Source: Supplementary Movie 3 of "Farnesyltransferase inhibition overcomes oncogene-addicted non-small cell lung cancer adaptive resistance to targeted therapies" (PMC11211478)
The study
The authors follow the cell cycle live in lung cancer cell lines driven by different oncogenes while treating them with the matching targeted drug, and combine this with RNA sequencing and drug tests.

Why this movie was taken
It is one of a set showing different EGFR-mutant lines under the same drug. Here a subclone of PC9 (human lung adenocarcinoma, EGFR exon 19 deletion) is treated with 1 µM osimertinib, an EGFR inhibitor. Subcloning was meant to limit pre-existing resistant cells. Cells carry the FUCCI cell cycle reporter: red nuclei are in G1, green in S/G2; yellow is red and green together, which should correspond to G1/S. Colours are overlaid on grey transmitted-light images. Single panel, Incucyte S3, stated as 1 image per hour; the printed clock runs from 0 to 29 d 21 h, so the file seems to skip some images. When drug was added relative to clock zero is not stated. Scale bar 400 µm; field 1.61 x 1.21 mm.

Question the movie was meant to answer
How do cell number and cell cycle phase change over time in osimertinib?

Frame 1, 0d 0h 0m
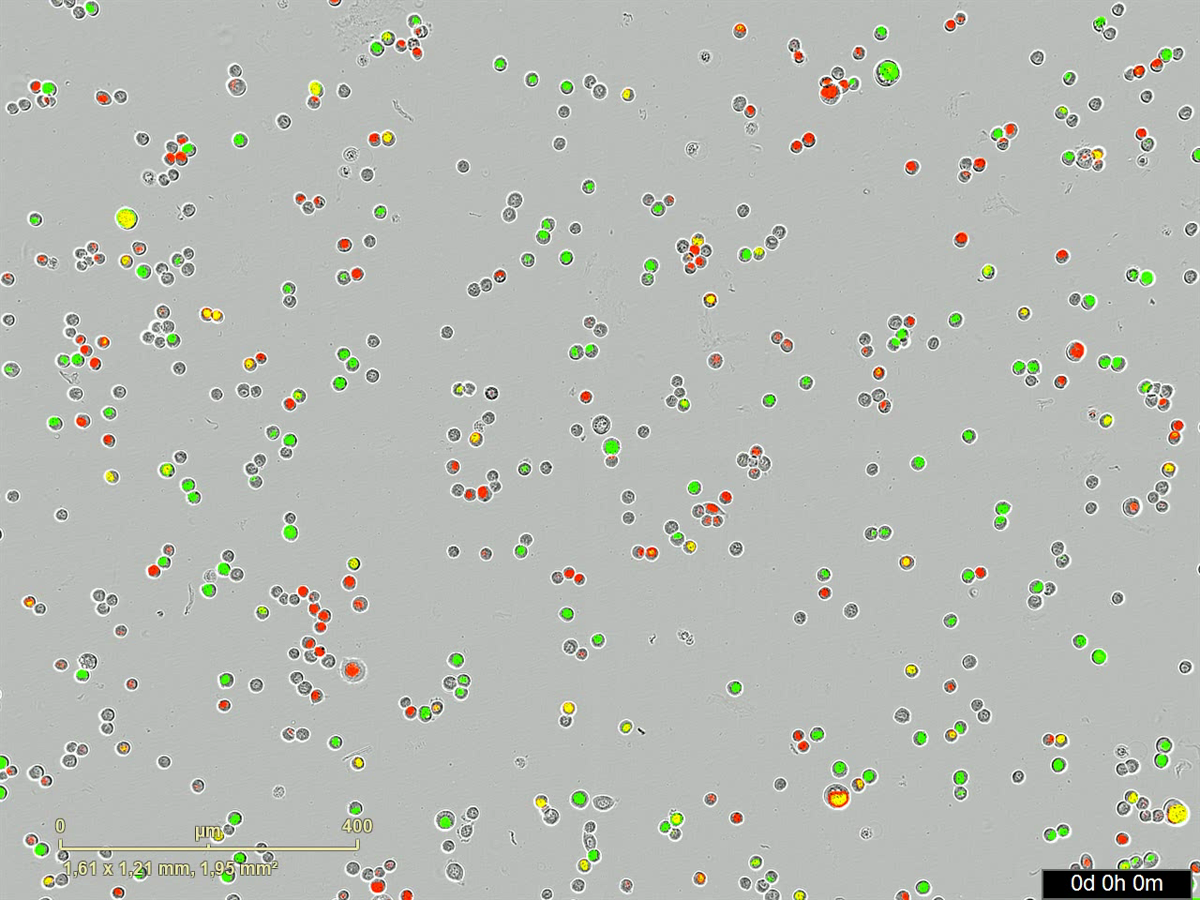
These are PC9 lung adenocarcinoma cells, whose exon 19-deleted EGFR signals without needing ligand. That signal, mainly through RAS-ERK and PI3K-AKT, keeps cyclin D high, drives cells from G1 into S phase and restrains pro-apoptotic proteins such as BIM. Osimertinib binds covalently in the mutant kinase's ATP pocket, so the experiment asks what becomes of cells that depend on this one input: death, arrest in G1, or continued cycling. FUCCI reports phase through regulated destruction: typically, a Cdt1 fragment accumulates in G1 and is degraded in S phase, while a geminin fragment accumulates through S/G2 and is destroyed from late mitosis into G1.

The population is asynchronous now, with G1, S/G2 and double-positive nuclei intermixed, so no G1 block is evident. Nearly all cells are round, phase-bright and unspread, singly or in small clumps; so many rounded together, in every phase, suggests recent seeding rather than mitosis or drug injury. Many cells show neither reporter. Some may be in early G1, when both are low, but so large a share probably also includes cells with weak or absent reporter expression. A few cells are far larger than the rest, possibly polyploid. Drug timing is unknown, so this is only a provisional baseline.

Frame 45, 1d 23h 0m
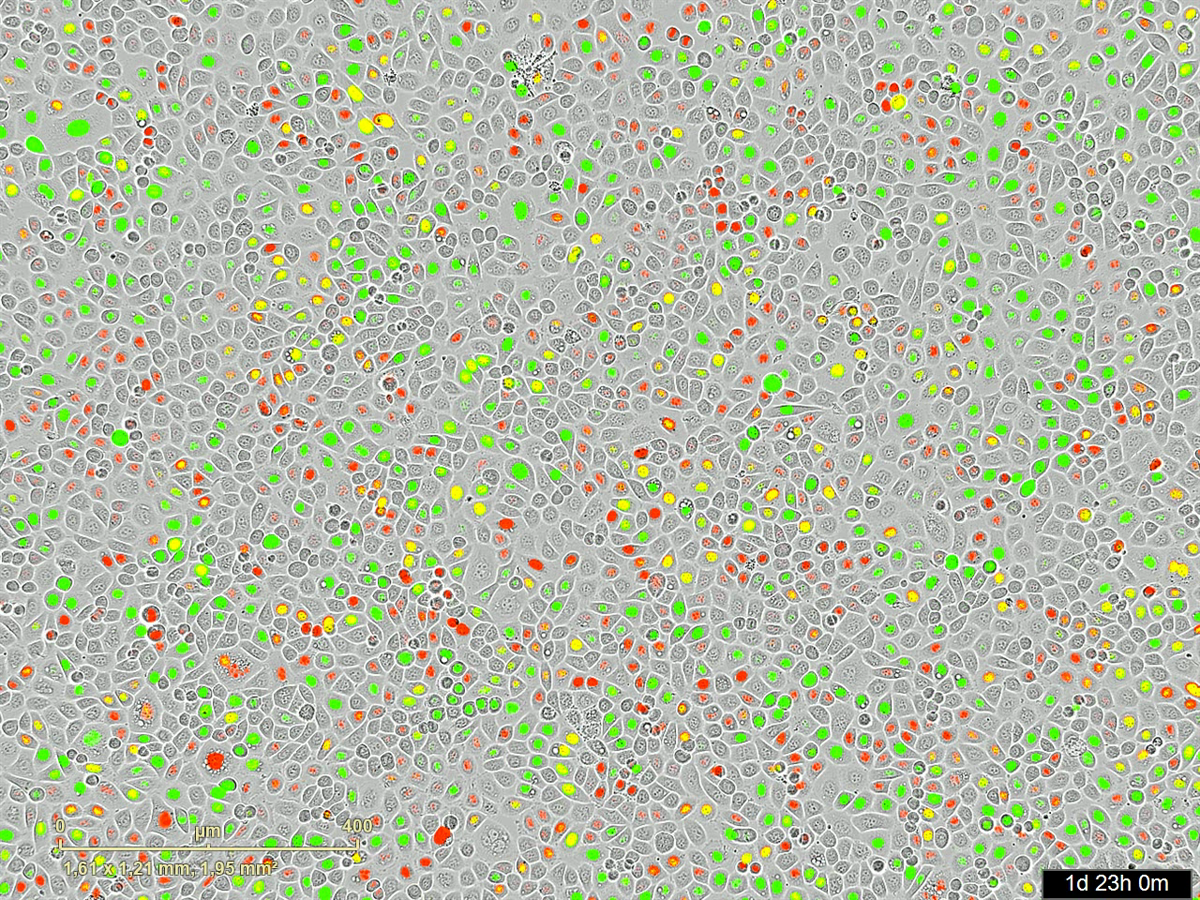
The cells have attached and multiplied about fivefold in 47 hours, so the EGFR-driven cycle has been running. Rounded cells were flattening into spindles by 8 hours, which supports recent seeding. Labelled nuclei rose from roughly 275 to 1,300, or about two divisions per cell, though late-settling cells may add a little.

Double-positive nuclei became prominent around 16 hours, S/G2 nuclei around 22, and G1 nuclei around 28 as numbers climbed; S/G2 nuclei were plentiful again by 36. This hints at a loosely synchronized wave after replating.

At 1d 21h the crowded layer was still a mixture of spindles, ruffled and rounded cells with gaps; two hours later the cells form a smooth, nearly continuous cobblestone sheet. So coordinated a change is too fast for growth or crowding alone. A sudden loss of EGFR-driven ruffling and motility could cause it, so osimertinib was probably added in this gap, although fresh medium or handling might contribute.

All phases are still present, and only scattered cells look granular or fragmented, as expected if drug has had at most about two hours to act. Many healthy, spread cells remain unlabelled, favouring weak or absent reporter expression over early G1.

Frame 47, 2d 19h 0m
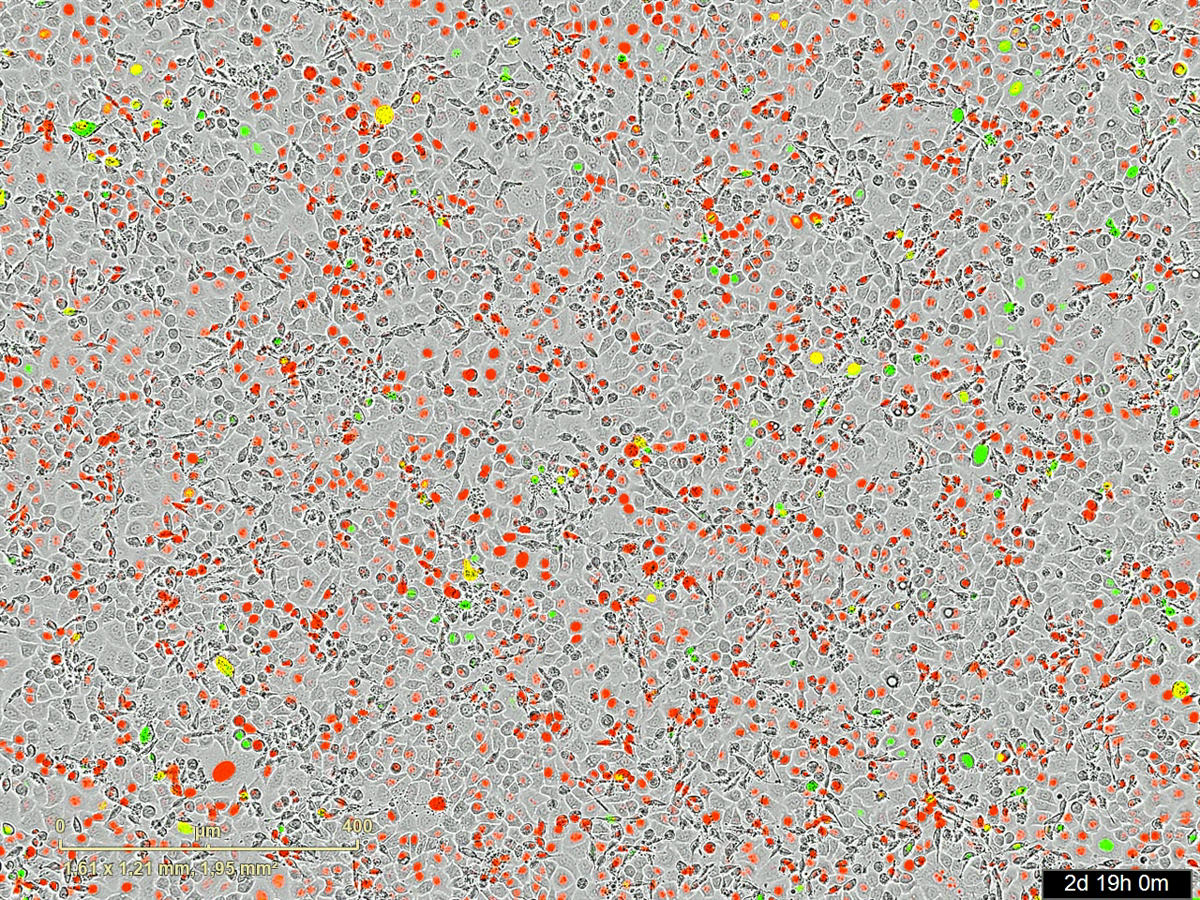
The population has largely stopped entering S phase, and many cells are dying. Twenty hours ago the phases were mixed; now G1 nuclei dominate the labelled cells and S/G2 nuclei are sparse. Cells past G1 probably finished the cycle and divided, then stopped in the next G1, as expected if losing ERK and AKT signalling lowers cyclin D, raises p27 and keeps RB active.

Across the sheet, cells have shrunk into dark rounded or spindle-shaped remnants and granular fragments, consistent with apoptosis; in EGFR-mutant cells, BIM accumulation typically drives this. Many remnants carry G1 signal, but some carry S/G2 or both, so death is not confined to one phase. Double signal in fragments need not mean G1/S, since dying cells can autofluoresce.

Between them, flat, intact cells still form much of the sheet, so the response is split. Crowding could add to G1 arrest but poorly explains this much death. Osimertinib was probably added near the previous frame.

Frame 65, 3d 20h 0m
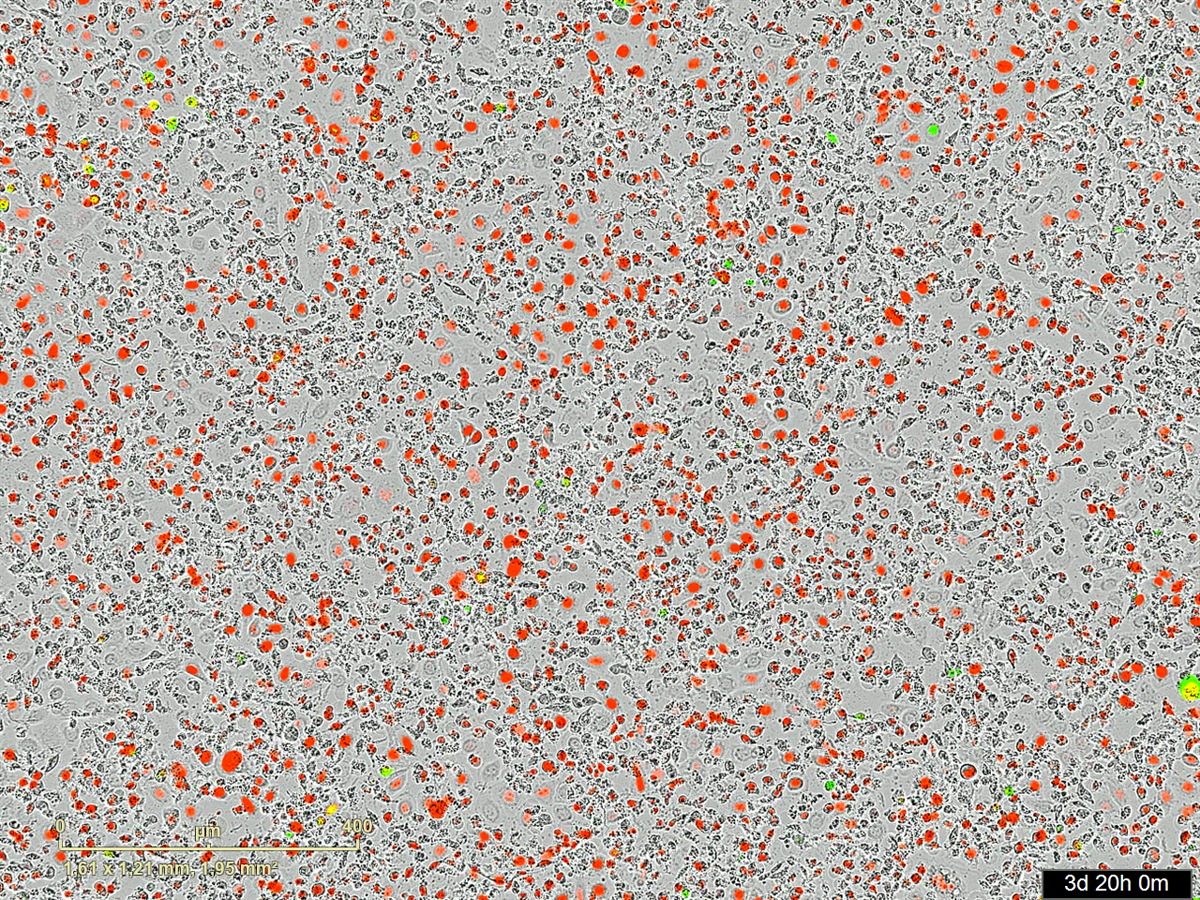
Apoptosis has now dismantled most of the sheet, and the survivors are held almost entirely in G1. The cobblestone borders had largely broken up within about 11 hours, as neighbouring cells retracted into dark spindles. Over the rest of the day those spindles collapsed into granular clusters, a progression from shrinkage to fragmentation that strengthens the apoptosis reading.

S/G2 signal is now rare. Early on, a few adjacent G1/S nuclei gained geminin reporter over about seven hours, so the block was not yet complete, but they were gone about four hours later. Either death or division, which destroys geminin, could explain that.

Between the remnants, scattered cells stay flat and intact, with smooth, often large G1 nuclei, and some carry no reporter. They are probably spreading into vacated space, and may be drug-tolerant or simply dying later. Many remnants still hold Cdt1 reporter, so counting every G1 signal would overstate live arrested cells.

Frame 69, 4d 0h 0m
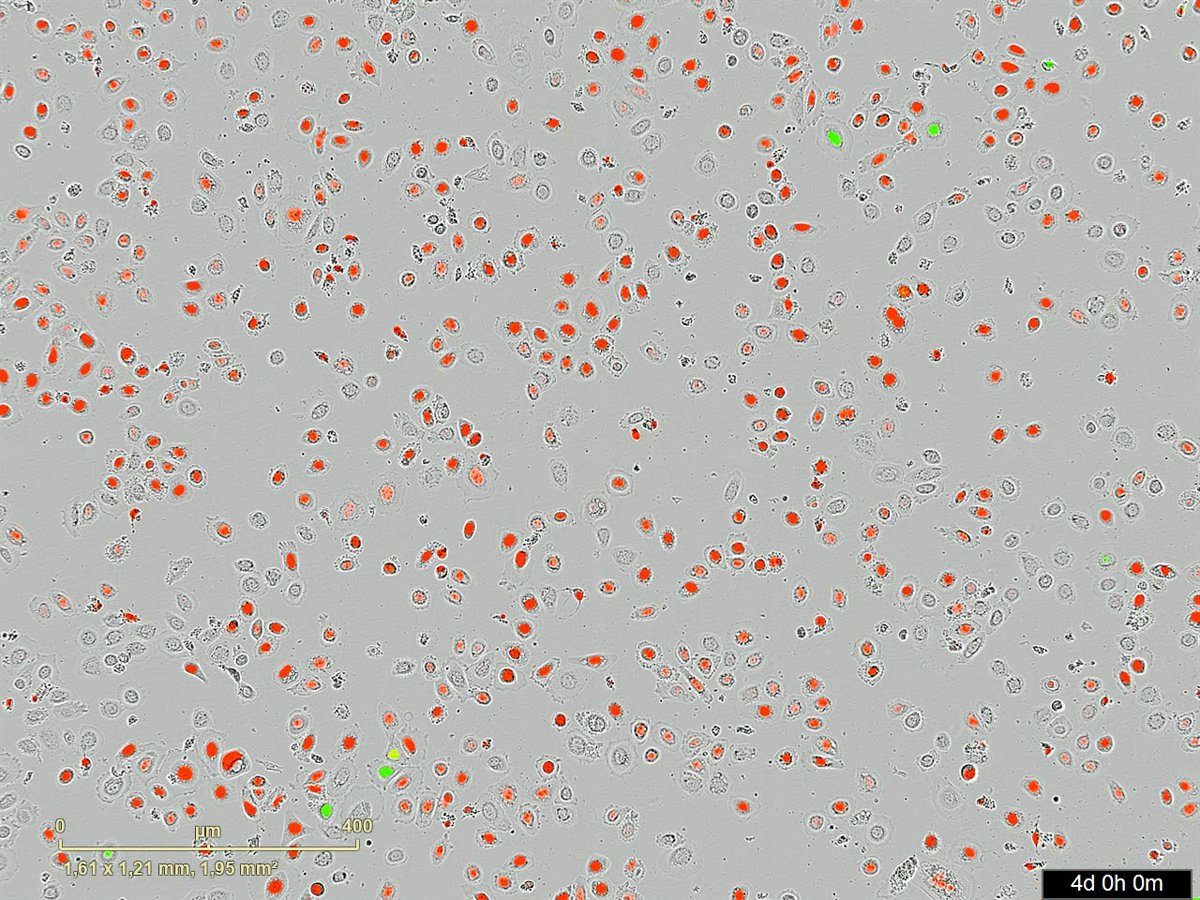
Loosely held dead cells were probably washed away in a medium change, exposing the survivors. Debris hardly altered over the first two hours, then almost all of it vanished by the next image, far too abruptly for a burst of apoptosis or for clearance by neighbours. The fall in objects therefore mostly reflects deaths that had already happened, though weakly attached live cells may also have been lost.

Several hundred cells remain, most labelled ones with G1 nuclei, so the arrest no longer rests on counting Cdt1-positive remnants. Many are compact with scalloped edges, perhaps from stress or handling, and a few still fragment.

The block is leaky: in one neighbouring pair, a double-positive nucleus became S/G2 while its partner gained geminin reporter, passing from G1 toward S. This began before the clearing, so fresh medium did not trigger it. Residual mitogenic signalling could allow it, but whether these cells will divide is unknown, as is whether drug was renewed.

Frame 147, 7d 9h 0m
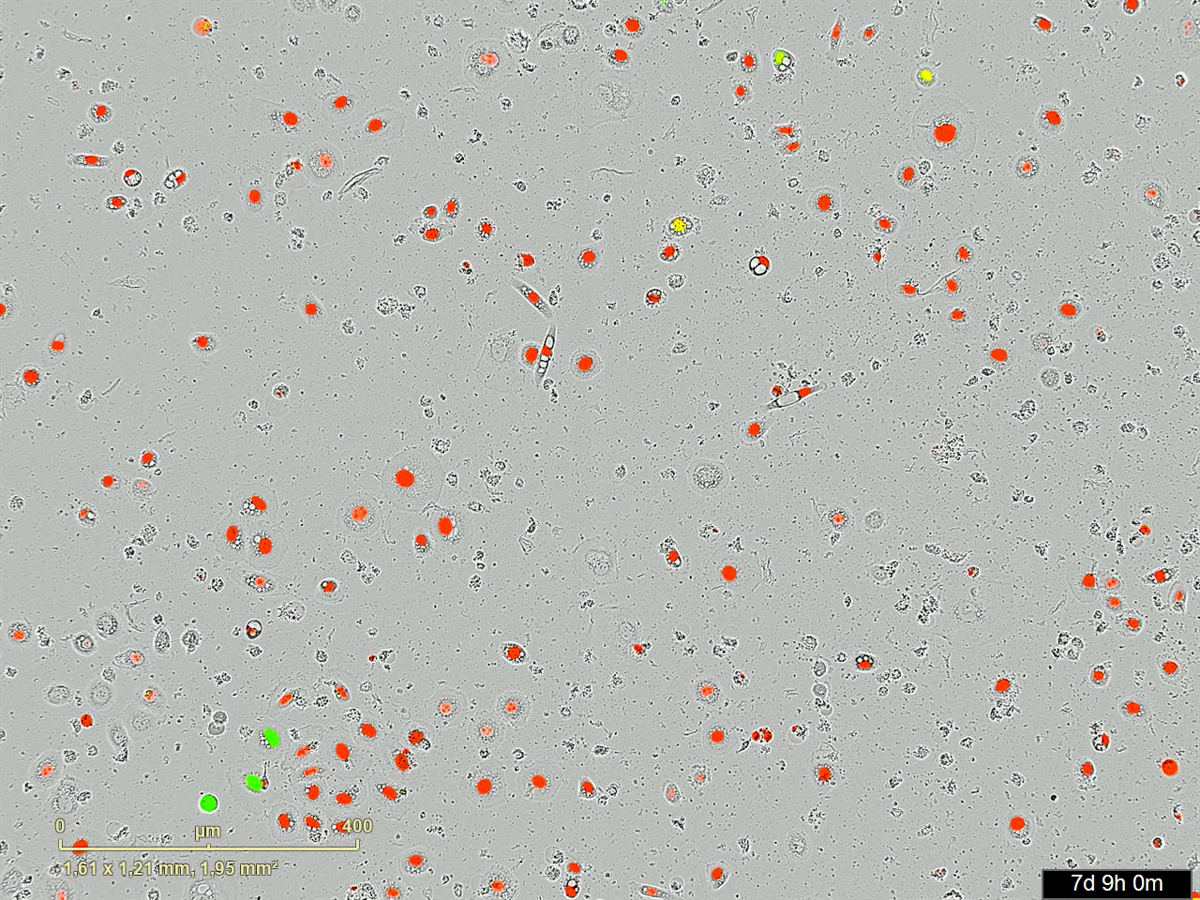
Osimertinib keeps killing over these three days, but a small minority escapes the G1 block and completes more than one cycle. About 500 labelled nuclei have fallen to roughly 150. Shrunken, fragmenting cells accumulated through 6d 19h; the later drop in debris probably reflects another medium change. Continued death long after growth slowed suggests cells cross the apoptotic threshold at different times.

Division is now well supported, answering the earlier doubt. One of the neighbouring S/G2 pair had gone by 4d 21h, and close, faint G1 nuclei lay there by 5d 4h. In the same cluster, two S/G2 nuclei at 6d 6h gave way within two hours to cells lacking reporter, and by 6d 13h to four faint G1 nuclei, as expected when geminin is destroyed at mitosis and Cdt1 reporter begins to return. These probable daughters were double-positive or S/G2 by 7d 1h, so they re-entered S phase within about 17 hours of birth. The cluster may hold related cells or a supportive niche.

Elsewhere, a dozen or more scattered cells became double-positive around 5d 4h; some reached S/G2, but few evident daughters followed, and losses still outweigh births.

Most survivors remain in G1, some unusually spread. Many have developed large clear vacuoles that indent or displace the nucleus, perhaps swollen endolysosomes from stress or drug accumulation; their fate is unclear.

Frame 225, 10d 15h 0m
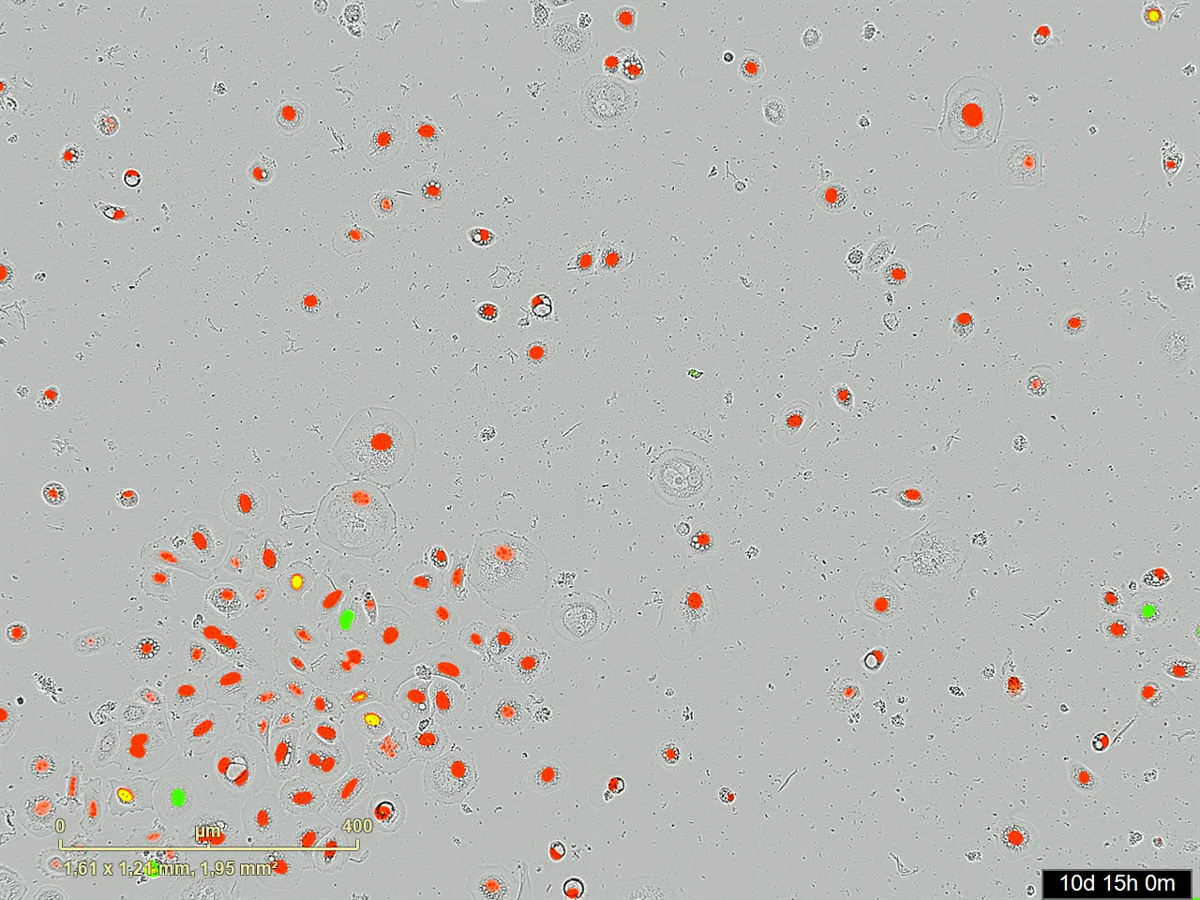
One cluster of PC9 cells is now growing as a colony, while the scattered survivors remain mostly in G1 and keep dwindling. Its labelled nuclei rise from roughly two dozen to more than sixty, including many close pairs with faint Cdt1 reporter by 9d 13h, as expected for new daughters. S/G2 nuclei are prominent around 8d 23h and again at 10d 3h, with G1 dominating in between and now, suggesting partly synchronized cycles of about a day, though the sampling is coarse. Net growth is slower than that, so some members probably pause or die.

Births now roughly balance losses overall. Repeated cycling in one place favours a heritable, perhaps clonal state, possibly with bypass signalling restoring ERK and cyclin D, but a local niche remains possible. Growth preceded the probable medium change after 9d 13h. Elsewhere, occasional S/G2 cells yield no colony. Several cells, notably at the colony edge, have become very large and flat; one with strong Cdt1 reporter stays undivided, perhaps senescent-like.

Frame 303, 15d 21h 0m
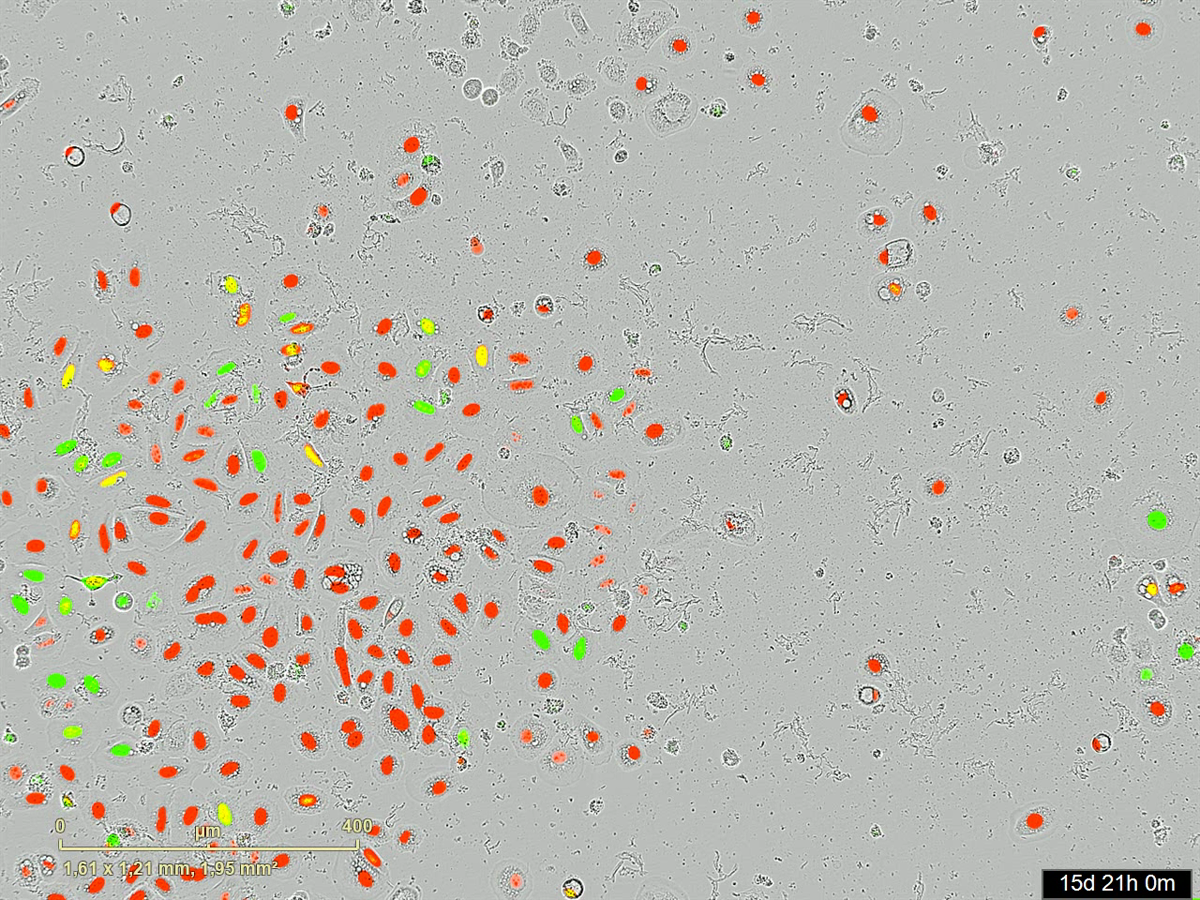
The surviving colony now expands mainly from its margin, with labelled nuclei rising from about seventy to roughly 200 in five days. Its upper and outer cells run through the cycle in local waves: S/G2 nuclei crowd there at 13d 18h. Twelve hours later, rounded geminin-positive cells, probably entering mitosis, sit near faint paired nuclei, and many double-positive nuclei line this zone by 14d 19h. S/G2 cells remain there now, while the packed interior is mostly G1.

At 11d 4h the interior still held S/G2 cells, so this pattern is newer, though a day and a half after 12d 4h went unsampled. Open space may help edge cells spread and signal through YAP or residual ERK, while crowding adds to drug-induced arrest inside; position thus matters as well as any heritable escape. Net doubling takes about three and a half days, consistent with pausing and continued death, though the colony is cut off by the field edge.

Scattered survivors still dwindle. A small, mostly unlabelled group at the top has grown, so reporter counts may miss some regrowth.

